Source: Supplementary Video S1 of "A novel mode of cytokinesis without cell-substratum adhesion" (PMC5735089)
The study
The authors coat coverslips and plastic dishes with Lipidure, a non-adhesive phosphorylcholine polymer, so that Dictyostelium discoideum cells cannot attach to the bottom. They then ask how the cells behave, grow and divide without a substratum, comparing wild type with several mutants and with ordinary dishes and shaking culture.

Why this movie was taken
It is part of the basic description of wild-type cells (AX2) kept unshaken in a Lipidure-coated plastic dish. It is a single panel of transmitted light, apparently phase contrast, with no fluorescent marker; cells look bright on a dark grey background. Detached cells can be shifted by Brownian motion and can still change shape. The clock printed top left runs from 0 to 3993 s over 400 frames, so about 10 s per frame; how long after plating it starts is not stated. A scale bar is drawn bottom right in the first frame, but its length is not given for this movie.

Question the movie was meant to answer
How do the position, shape and distribution of wild-type cells change over about an hour when they cannot attach to the dish?

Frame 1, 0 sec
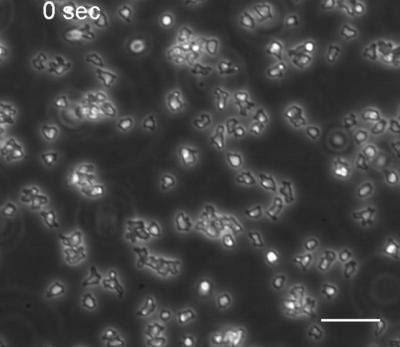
These are Dictyostelium amoebae, single cells whose shape is set by a thin actin cortex under the membrane. Actin polymerisation pushes out pseudopods and myosin II contracts the cortex; on an ordinary dish, adhesion to the bottom turns this cycle into crawling. Lipidure removes that grip, so the experiment asks which behaviours survive: cells may still change shape, but their positions should depend more on Brownian motion, fluid drift and contact with neighbours. Dictyostelium also makes cell-cell adhesion proteins such as DdCAD-1, which could hold cells together when they meet; how much of it these growing cells carry is not shown here.

At the start, the amoebae lie mostly in one focal plane, so they have probably settled by gravity without attaching. Many are angular or elongated with short, blunt projections, which suggests their cortex is active and that losing the substratum has not simply rounded them up. A minority are compact and very bright, meaning thicker or rounded; some may be preparing to divide, but one frame cannot tell. Many cells are single or paired, while others already form chains and clusters of several to perhaps a dozen or more, some apparently piled up. Whether these contacts are adhesive or just crowding, and whether clusters grow, needs later frames.

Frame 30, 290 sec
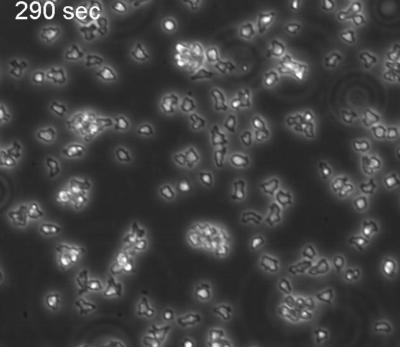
The detached amoebae keep remodelling their cortex but turn little of that work into travel. Many single cells switch between triangular, elongated and lobed outlines within about 50 s while staying within roughly a cell length of where they began. Actin protrusion and myosin contraction are probably still cycling with nothing to pull on; Brownian motion or slow drift could account for the small displacements.

Contact, by contrast, is building larger groups. The large central cluster takes in the cell beside it, then draws its ragged edge into a smooth oval, and two smaller groups nearby meet end to end. Cells that merely lay crowded together should not round up as a unit, so this favours cell-cell adhesion plus cortical tension, though DdCAD-1 itself is not tested here. Some cells also come into focus from above and then take on angular outlines, so settling is still supplying cells. At least one very bright cell became angular without dividing, so brightness alone is a poor sign of approaching division.

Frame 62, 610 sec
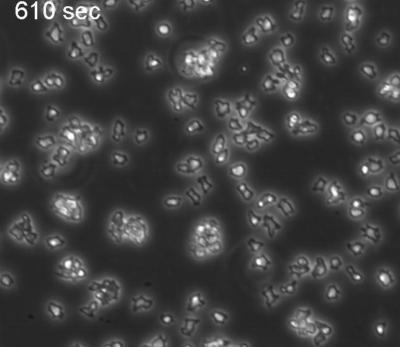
Contact is now doing what the dish cannot: giving the amoebae something to pull against. The two groups that had met end to end draw into one compact mass within about 50 s, and lower down a short chain of cells folds into a clump just as fast. The uppermost large cluster also takes in the cells along its flank. Cell-cell adhesion with actomyosin contraction probably drives this, with cells crawling over one another, although tilting of a loose group could also change its outline.

The clusters stay fluid. The newly merged one becomes oval, then two-lobed by 610 s, and the central one goes from oval to irregular and back. My earlier emphasis on rounding needs softening: a smooth outline is a passing state.

Single cells still reshape almost in place, and three neighbours remain separate despite lying close, so proximity alone does not ensure joining. One compact bright cell near the top stays round throughout without cleaving.

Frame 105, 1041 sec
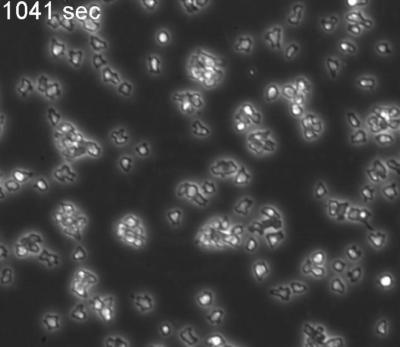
The detached amoebae gather mainly by local collection, while one cell near the right edge divides without any substratum. It is round from about 630 to 890 s, free of its neighbours, elongates by 940 s, pinches at its middle by 980 s and forms two bodies by about 1011 s, which lie against the adjacent clump by 1041 s. An equatorial contractile ring is the likely cause: cells lacking myosin II cannot divide in suspension but can on an adhesive surface (PMC3343096).

Just right of centre, the lower part of a straggling chain packs into a rounded clump within about 70 s, while the angular cells above it take until roughly 900 s. The two clumps then lie against each other without blending through 1041 s. My earlier picture of rapid merging was too general.

Cohesion is also reversible. The group above them rounds up by 820 s, then opens into a lobed chain. The large central cluster is round at 900–970 s but then stretches toward newly gathered neighbours, as expected if its cells still push and pull.

On the right, a chain's end cell extends a thin process. Its tip is free until about 780 s and reaches a nearby cell by about 830 s, so it is a protrusion that found a partner, not a division bridge. The bright round cell near the top still has not cleaved.

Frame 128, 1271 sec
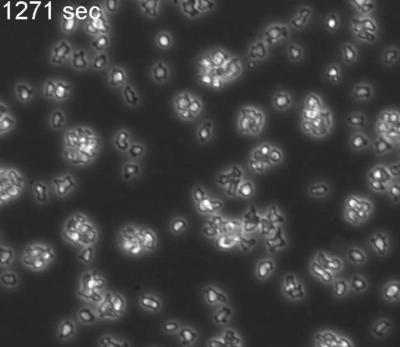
The amoebae keep consolidating, but only where contact becomes adhesion. Right of the uppermost large cluster, the lobed chain meets the clump below it by about 1081 s, and they share one compact mass by 1161 s, still two-lobed at 1271 s. Rounded clumps can therefore merge quickly. The two clumps that had lain against each other instead separate by 1121 s and stay apart, so they were probably touching without firm adhesion.

On the left, a straggling triangular group draws into a round cluster, as expected if cohesive cells pull inward. The large central cluster does the opposite, loosening into a ragged line with its angular neighbours.

On the right, the thin process persists to about 1121 s, then shortens and is gone by 1161 s as its chain contracts into a clump, leaving the far cell separate. A slender protrusion had reached a partner, but it probably could not hold against the chain's inward pull. The bright cell near the top is still round and uncleaved.

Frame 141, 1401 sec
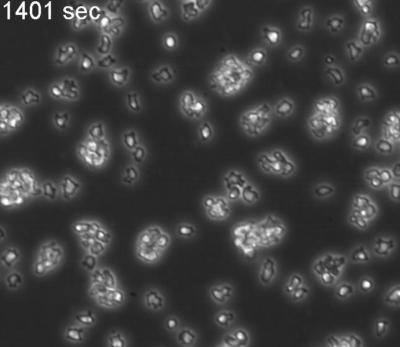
The detached amoebae now show that loosening can be a step toward capture. The central cluster, ragged at 1271 s, had apparently extended contacts to its angular neighbours. By about 1311 s these cells shorten and brighten against it, and by 1341–1361 s they share one mass, still elongated at 1401 s. I should therefore correct my reading of that ragged line as the opposite of consolidation. Adhesion followed by actomyosin contraction probably hauls the cells in, with some climbing onto others.

The small clump just above also compacts, whereas the trio beside it stays open, its cells touching while they reshape. At lower left, two abutting clumps become one elongated mass by about 1381 s.

Many cells and clusters also shift the same way, several large clusters farther than nearby single cells. That points to fluid drift, perhaps stronger on taller clusters, which could carry them into neighbours. The bright cell near the top remains uncleaved.

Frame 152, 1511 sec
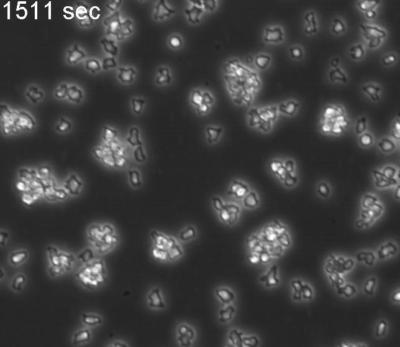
The amoebae now give the clearest sign yet that cell contacts transmit pulling force. At lower left, a single cell bridges an upper group and an elongated clump beneath it. The upper group first spreads into radiating arms around 1441 s, then rounds up by 1491 s. The lower clump shortens and, after about 1461 s, moves up and leftward, against the general rightward drift of its neighbours. Drift alone fits this poorly; contraction through the adhesive bridge, or cells crawling on one another, is more likely. A third clump to the left ends up beside the pair, apparently carried there largely by drift.

The large cluster at far left tapers toward the adjacent cell and has taken it in as a tail by 1511 s. The central mass goes from two-lobed through wedge-shaped to compact, while the uppermost large cluster lengthens until it meets the group below, still distinct. On the right, one cluster covers less area but brightens, suggesting that its cells pile up. The round cell near the top remains uncleaved.

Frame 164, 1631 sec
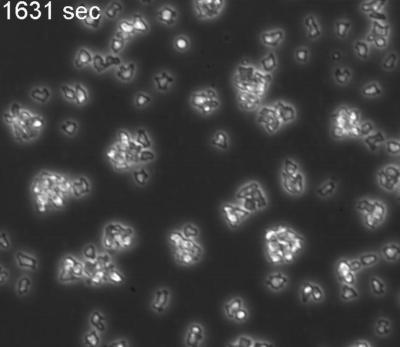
The amoebae keep remaking contacts, and capture takes a visible sequence of steps. The central cluster, after its ragged margin opens around 1571 s, sends short processes to the two cells on its right by 1591–1611 s; by 1631 s they sit against its flank. Protrusions probably find and stick to neighbours, then cortical contraction draws them in.

At lower left, the cells change partners. The bridging cell loses the upper group, which extends downward around 1551–1591 s but rounds up alone by 1611 s. That cell stays on the lower clump, which opens out and joins the third clump in one elongated mass. Adhesion is therefore strong enough to merge groups yet breakable by pulling or drift.

The far-left cluster finishes one capture: the small cell held as its tail is drawn in by about 1531 s. The larger angular cell just beyond stays separate, and the two only come into contact from about 1591 s. Rightward drift continues, again carrying large clusters about twice as far as single cells, and the round cell near the top remains uncleaved.

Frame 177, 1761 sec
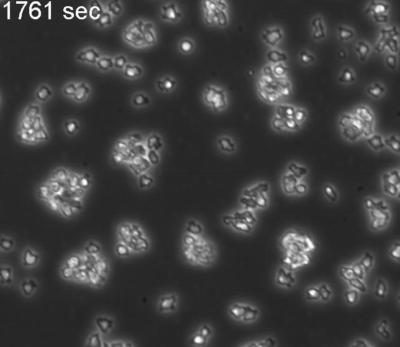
The amoebae complete several captures, and the far-left cluster, having already drawn in one small cell, now takes the larger neighbour beyond it. That cell comes firmly against the flank by 1651–1671 s, is held as a tapering tail around 1701–1741 s, and is drawn into a rounded mass by 1761 s. The right-hand cluster similarly takes in its nearest flank cell and spreads as it does so. Probably adhesion must withstand the cortical pull before a cell can be hauled in.

Among cells already in contact, compaction is quicker: the bright chain near the top becomes a round clump by about 1701 s, and the merged lower-left mass loses its elongated form by 1741 s, still carrying the bridging cell.

Contact alone does not set the pace, however. The central cluster's two flank cells remain distinct, while it extends downward to a third. The uppermost large cluster and the group below it, which had met at about 1511 s, draw apart to a narrow gap from about 1681 s as each rounds up. The two clumps right of centre narrow their contact to a neck rather than blend, perhaps because each contracts inward more strongly than their interface spreads. The round cell near the top still has not cleaved.

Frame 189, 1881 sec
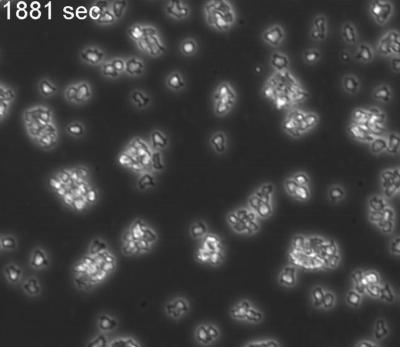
The amoebae mainly rearrange within their clusters over this interval, and neighbouring clusters change in opposite directions. At lower right, the bright, piled-up mass begins spreading by 1781 s and ends as a broad oval with many dark cell outlines, while the lower-middle cluster shrinks to a smaller, brighter body. Cells probably crawl over one another, unstacking in one and piling up in the other, though tilting could contribute. Cluster area is therefore a poor guide to cell number.

Small groups behave just as variably. Right of centre, the hooked chain folds into a clump by about 1861 s; its two neighbouring clumps keep reshaping yet stay joined and unblended. At upper left, the four-cell chain straightens around 1821 s, then parts from its end cell by 1881 s, perhaps because pulling or drift overcame adhesion.

The central cluster's flank cells, in contact since 1631 s, are still not absorbed, so capture can stall. Rightward drift continues, and the round cell near the top remains uncleaved.

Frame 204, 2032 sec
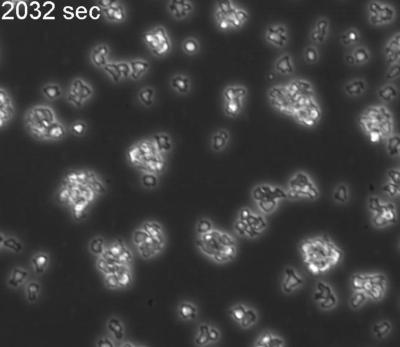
The amoebae complete one large merger and undo some recent stacking. The uppermost large cluster and the group below it, which first met at about 1511 s but had drawn apart, are joined by a narrow neck by 1911 s, widen it from about 1981 s and form one mass by 2032 s. Once the contact was remade, fusion took only about two minutes, so the earlier delay probably came from touching that did not hold rather than from slow blending.

Piling up proves reversible: the small, bright lower-middle cluster spreads into a broad oval by 1961 s, while the broad lower-right one shrinks into a bright, compact body and loses its flank cell. Cells are probably climbing over and off one another, though tilting remains possible.

Captures stay uneven. The central cluster takes in the lower of its stalled flank cells by about 2001–2032 s; the upper remains distinct. At upper left, the lost end cell rejoins its chain. Right of centre, the upper of the paired clumps reaches its neighbour by 2032 s, linking three clumps. The round cell near the top remains uncleaved.

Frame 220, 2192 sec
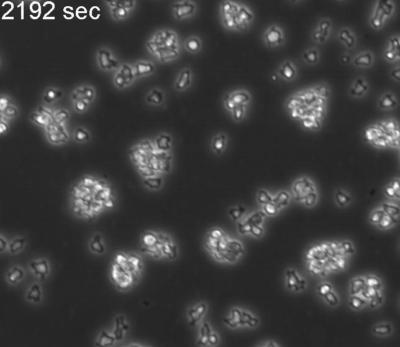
The merged amoebae now consolidate: the uppermost large cluster shortens from an elongated mass into a compact wedge by about 2112 s, as expected if cells crawl and contract across their widened interface. The far-left cluster likewise pulls in its tail and rounds up by 2082 s.

Gathering does not hold every neighbour. The lower-left mass contracts into a small, bright body and leaves its satellite cell behind, nearly in place, so contraction plus rightward drift probably broke a weak contact. The clump beside it sends out a tapered process from about 2112 s, reaches no partner, and has largely drawn it back by 2192 s. In contrast, the cell beneath the central cluster flattens against its base by 2162–2192 s, suggesting a spreading adhesive interface; its upper flank cell remains distinct.

Near the top, a single angular cell becomes rounder from about 2142 s, though short projections still stud its edge at 2192 s. That could be the start of mitotic rounding, or a passing change of shape. The older round cell remains uncleaved.

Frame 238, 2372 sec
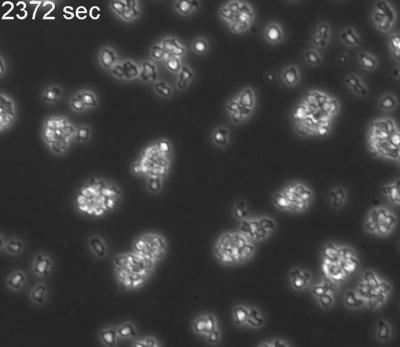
The amoebae complete two mergers, and one requires a change of partner. Right of centre, the middle of the three linked clumps reaches toward its right-hand neighbour by 2252 s, parts from the clump below as the two fuse by 2282 s, and becomes a compact oval by 2342 s. Competing contacts probably pull on it, with the stronger or faster-growing interface winning. The released lower clump then touches the large cluster beside it. At lower left, two bodies meet around 2252 s and share one elongated mass by 2372 s, their waist fading.

Near the top, the cluster beside the round cell opens out by 2282 s and touches the chain and loose cells around it, another loosening that widens its contacts.

The central cluster's lower cell did not stay flattened: it now hangs by a narrow contact, so that interface did not keep spreading. Near the top, the cell that began rounding at about 2142 s loses its last projections by about 2270 s and is now smoothly round and bright, as a cell in mitosis would be. It has not cleaved, but about 100 s of full rounding is too little to argue either way. The older round cell has not cleaved.

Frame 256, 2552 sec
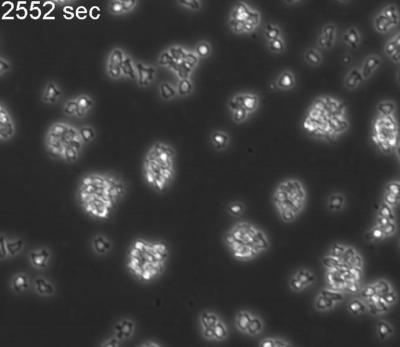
One isolated amoeba now divides without any substratum. The cell that became smoothly round near the top by about 2270 s stays round until about 2412 s, elongates by 2432–2462 s, narrows at its middle by 2472–2492 s and forms two similar bodies by 2512 s, still touching at 2552 s. Elongation to two bodies takes about 90 s, close to the pace of the earlier division near the right edge. With no neighbour to pull against, it probably cleaves by an equatorial contractile ring; in dividing cells on Lipidure, other work sees actin and myosin II flow toward the equator (PMC12849310). Its outline was that of one cell throughout the rounding, so two overlapping cells slipping apart is unlikely. The older round cell remains uncleaved.

Adhesion also finishes stalled captures: the central cluster takes in both flank cells by about 2432 s, and right of centre the lingering clump fuses with the large cluster by about 2492 s. The merged lower-left mass rounds up, while two right-hand clumps link into a chain after one extends upward.

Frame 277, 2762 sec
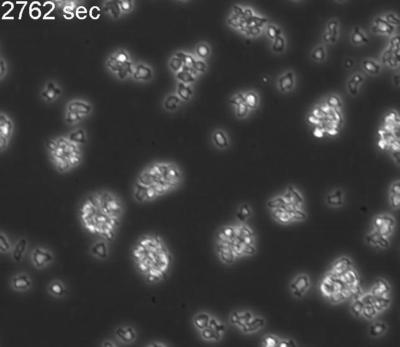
The detached amoebae extend their groups by bridging gaps, while weaker links break. At lower right, the small group beneath the large cluster is drawn into the gap beside it from about 2662 s, and the two big clusters now abut there. Elsewhere, the right-hand chain formed last interval parts again by 2762 s, probably because each clump contracts inward harder than their narrow contact can hold.

Lower centre, a cluster tapers toward the single cell above by about 2622 s and keeps it in contact afterward, though without absorbing it. The large left-hand cluster opens into lobes, rounds up, and now points a tip at the cell beneath.

The two probable daughters near the top turn angular, consistent with resumed protrusion after cleavage, but stay together and come against the adjacent cluster.

Several left-hand clusters shift downward while nearby single cells barely move, so uniform rightward drift no longer fits. The older round cell remains uncleaved.

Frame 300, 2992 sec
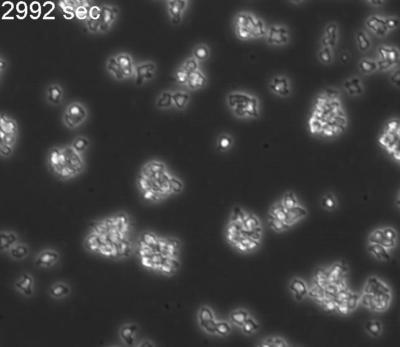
The amoebae now complete one long-delayed capture and nearly complete another. The large left-hand cluster tapers onto the cell beneath it by 2802 s, rounds up with that cell at its base by 2882 s, and has taken it in by 2952 s. The lower-centre cluster closes on its upper cell, in contact since 2622 s, until the two lie flush by about 2952 s, but the cell still forms a distinct dark outline at the rim at 2992 s. In both cases the cluster's margin closes on the cell, and the two clusters move in opposite directions. One light, unattached cell should yield most under mutual pulling, so cluster spreading and local drift probably contribute.

The left-hand cluster then closes on its large neighbour, leaving only a narrow gap. At lower right, the two abutting clusters keep a thin junction and do not blend.

The probable daughters draw into a lobed pair that parts from its cluster by about 2912 s and touches it again at 2992 s. An isolated central cell becomes round and bright from about 2912 s; it may be entering mitosis, but has not cleaved. Nor has the older round cell.

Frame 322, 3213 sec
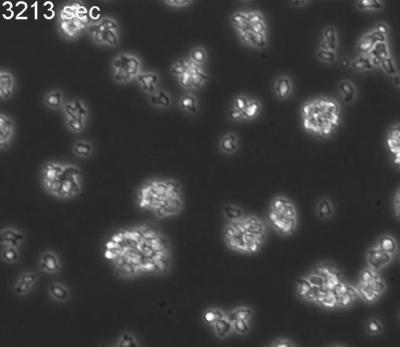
The amoebae fuse two of their largest clusters, and once contact is made the merger is fast. A thin process bridges the gap between the left-hand pair at about 3053 s, but the two bodies stay apart until about 3093 s. They then share a broad interface by 3103 s, lose their waist by about 3173 s and form one oval by 3213 s. Cells along both margins probably adhere and crawl across, while cortical tension draws the mass together. Near the top, a cluster and its neighbour likewise become one oval by 3103 s.

Contact again does not guarantee fusion. The lower-centre cluster meets the one on its right around 3063–3143 s, then parts from it. At lower right, the abutting pair separates and reconnects without blending, although the larger cluster gathers in its left flank cell.

The cell at the lower-centre cluster's upper rim, never fully taken in, works outward again and by 3213 s stands clear of the cluster except at its base, so that capture is failing. The bright central cell turns angular by 3033 s without cleaving, leaving mitotic entry unsupported. The older round cell remains uncleaved.

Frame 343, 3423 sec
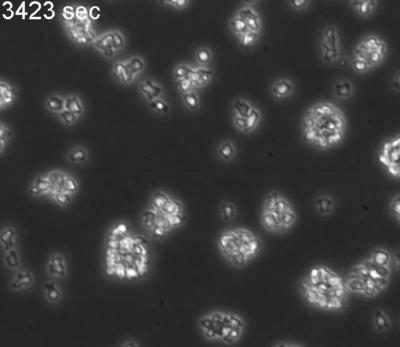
The amoebae mainly turn loose contacts into compact clumps, and the smaller groups finish first. At upper right, the open, branched group still has long arms at 3243 s but is a rounded mass by 3283–3323 s, so contraction across established adhesions probably needs only about a minute. At the bottom, two halves of a chain remain linked by a narrow neck at 3353 s, join by 3383 s and form one oval by 3423 s. The clump and cells beside the lower-right cluster likewise merge, yet their thin junction with that large cluster still does not blend.

The newly fused left-hand cluster holds together but covers less area, probably through inward contraction and piling up. It extends a blunt tip toward the cluster above from about 3353 s, without merging.

The lower-centre cluster now loses its upper cell completely by about 3323 s, confirming that weak capture. At upper left, a single cell joins a small chain. The older round cell remains uncleaved.

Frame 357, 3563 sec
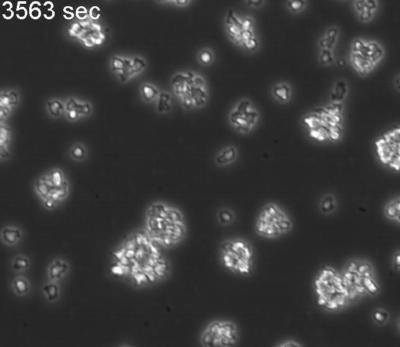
The amoebae now convert several lingering contacts into broad interfaces. At lower right, the two clusters long joined by a thin junction widen it from about 3493 s and lie flank to flank by 3543–3563 s, still two-lobed. My repeated point that this pair does not blend therefore described a delay; adhesion probably had to spread before cells could cross.

The fused left-hand cluster spreads from an oval into a broad triangle by about 3513 s, while the cluster above rounds up by 3473 s and then widens. Their cells meet only by 3563 s, so this is contact, not yet fusion. Unstacking probably brought their margins together, with drift a possible contributor.

Smaller groups finish faster: at upper left, two touching clumps share one mass by 3473–3493 s and compact by 3563 s; near the top, the branched group takes in its lower cell and becomes rounded. On the right, the large cluster becomes wedge-shaped and touches the elongated cell above. The older round cell remains separate and uncleaved.

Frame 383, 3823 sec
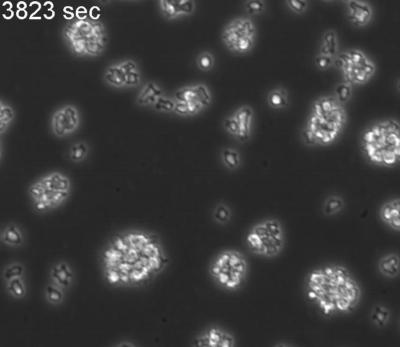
The amoebae finish two large mergers, showing that fusion is quick once the interface is broad. At lower right, the two lobes share one oval by 3603 s and are rounded by about 3653 s. The left-hand pair, only touching at 3563 s, has a wide junction by 3603 s, forms one elongated mass by 3653–3693 s and shortens into a round one by 3783–3823 s. Adhesive spreading probably joins the margins first; cell crawling and cortical tension then round the whole.

Smaller groups follow the same order: at upper left, a cell and clump join by about 3733 s and compact. Near the top, two loose cells link up, then bridge to the adjacent cluster by 3783 s. On the right, a stretched cell reaches between two clusters but shortens without uniting them.

Clusters on both sides of the field now shift downward and slightly leftward together, by rather less than a cell length, while single cells hardly move. Drift has therefore probably changed direction and again acts more strongly on larger bodies. The older round cell remains uncleaved; another single cell becomes round and bright from about 3733 s, without cleaving.

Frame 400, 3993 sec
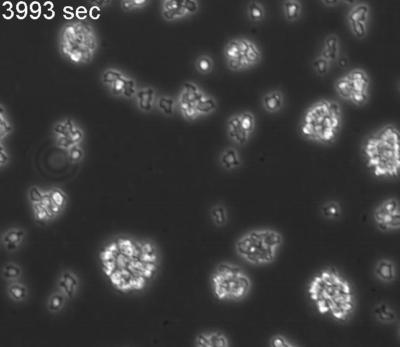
The amoebae end the hour still making and losing contacts. On the right, the stretched cell links the two clusters through about 3903 s, then stays with the upper one as they part by 3933 s. A single-cell bridge probably fails when its weaker interface gives way to the pull of contracting clusters and drift. Near the top, the two-cell bridge I reported also comes apart, leaving both cells separate by 3993 s. At left, a clump now touches the cell below without absorbing it.

The two largest recent mergers hold, so broad interfaces outlast thin links. The upper of the two lower-centre clusters spreads into a flatter oval, still unstacking.

The newer round, bright cell turns angular without cleaving. The older one has stayed smoothly round for the whole movie, more than 66 minutes, whereas the two cells that divided were round for only a few minutes beforehand, so it may be arrested or unhealthy.

Overall, without a substratum single cells reshape and occasionally divide but barely travel, while drift, adhesion and contraction gather many into larger, fluid clusters.

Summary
On Lipidure, Dictyostelium amoebae keep cycling actin protrusion and, probably, myosin contraction, but have no substratum to convert this into crawling. Other work finds cortical actin and myosin II still flowing in cells detached this way (PMC12849310). From 0 to 290 s, single cells change outline within about 50 s while staying within about a cell length. Neighbours provide a grip instead. Cells touch, probably adhere, and pull loose groups into clumps (610–1401 s). Clusters stay fluid, spreading, piling up and losing weakly held cells (1511–2372 s).

Large mergers follow once interfaces broaden: the uppermost pair by 2032 s, the left-hand pair by 3213 s, the lower-right pair by about 3653 s, and the left-hand mass with the cluster above by about 3823 s. Two cells also divide without a substratum or a neighbour in contact as they round: one near the right edge (round from 630 s, two bodies by 1011 s) and one near the top (smoothly round by 2270 s, two bodies by 2512 s).

By 3993 s, large rounded clusters dominate among scattered single cells and small groups. Adhesion and contraction are my inferred mechanism; no molecule was labelled or blocked.

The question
The movie answers this clearly for shape and distribution, and partly for position. Cells do not simply round up: most remain angular and active, as at 0 and 3993 s. Their distribution shifts from singles, chains and small groups (0 s) through growing clusters (1401, 2032 and 2992 s) to fewer, larger ones (3993 s). Separate bodies in the field fall from roughly 55 to 35 and the area they cover by about a third, consistent with gathering and piling up, although cells entering or leaving the field prevent a strict count.

Individual cells make little directed progress. Much of their displacement is shared drift, downward at first and rightward at about 1250–2000 s. The persistently round cell near the top shifted by one scale-bar length over the whole movie, so passive displacement is appreciable. Dictyostelium can swim slowly by pseudopods (PMC3212573), but without an adherent control Brownian motion, drift and weak self-propulsion cannot be fully separated.

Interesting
First, touching does not ensure fusion, but a broad interface leads to it fast. The uppermost pair met at about 1511 s, drew apart from about 1681 s, and fused within about two minutes of regaining a neck at 1911 s. The left-hand pair went from a gap to a broad interface in about 10 s (3093–3103 s) and lost its waist by 3173 s. I am fairly sure of the sequence; that adhesion must spread before cells cross is a guess. Test: measure interface width with labelled membranes, with and without DdCAD-1 or myosin II.

Second, one cell stayed round for over 66 minutes, never cleaved, and lay against or close beside a cluster from about 2550 to 3420 s without being taken in. The two dividing cells were round for only a few minutes. The persistence is clear; its cause is not. It may be arrested or dying, and capture may require protrusions. Test: nuclear and viability markers, and latrunculin-treated cells mixed with untreated ones.

Third, large clusters drifted about twice as fast as single cells while the drift was strongest (1250–2000 s), and the direction changed later. Taller clusters may catch faster flow, which would promote encounters; collective propulsion is less likely. I am fairly sure of the movement, but not of its cause. Test: track beads at several heights and compare live with fixed clusters.

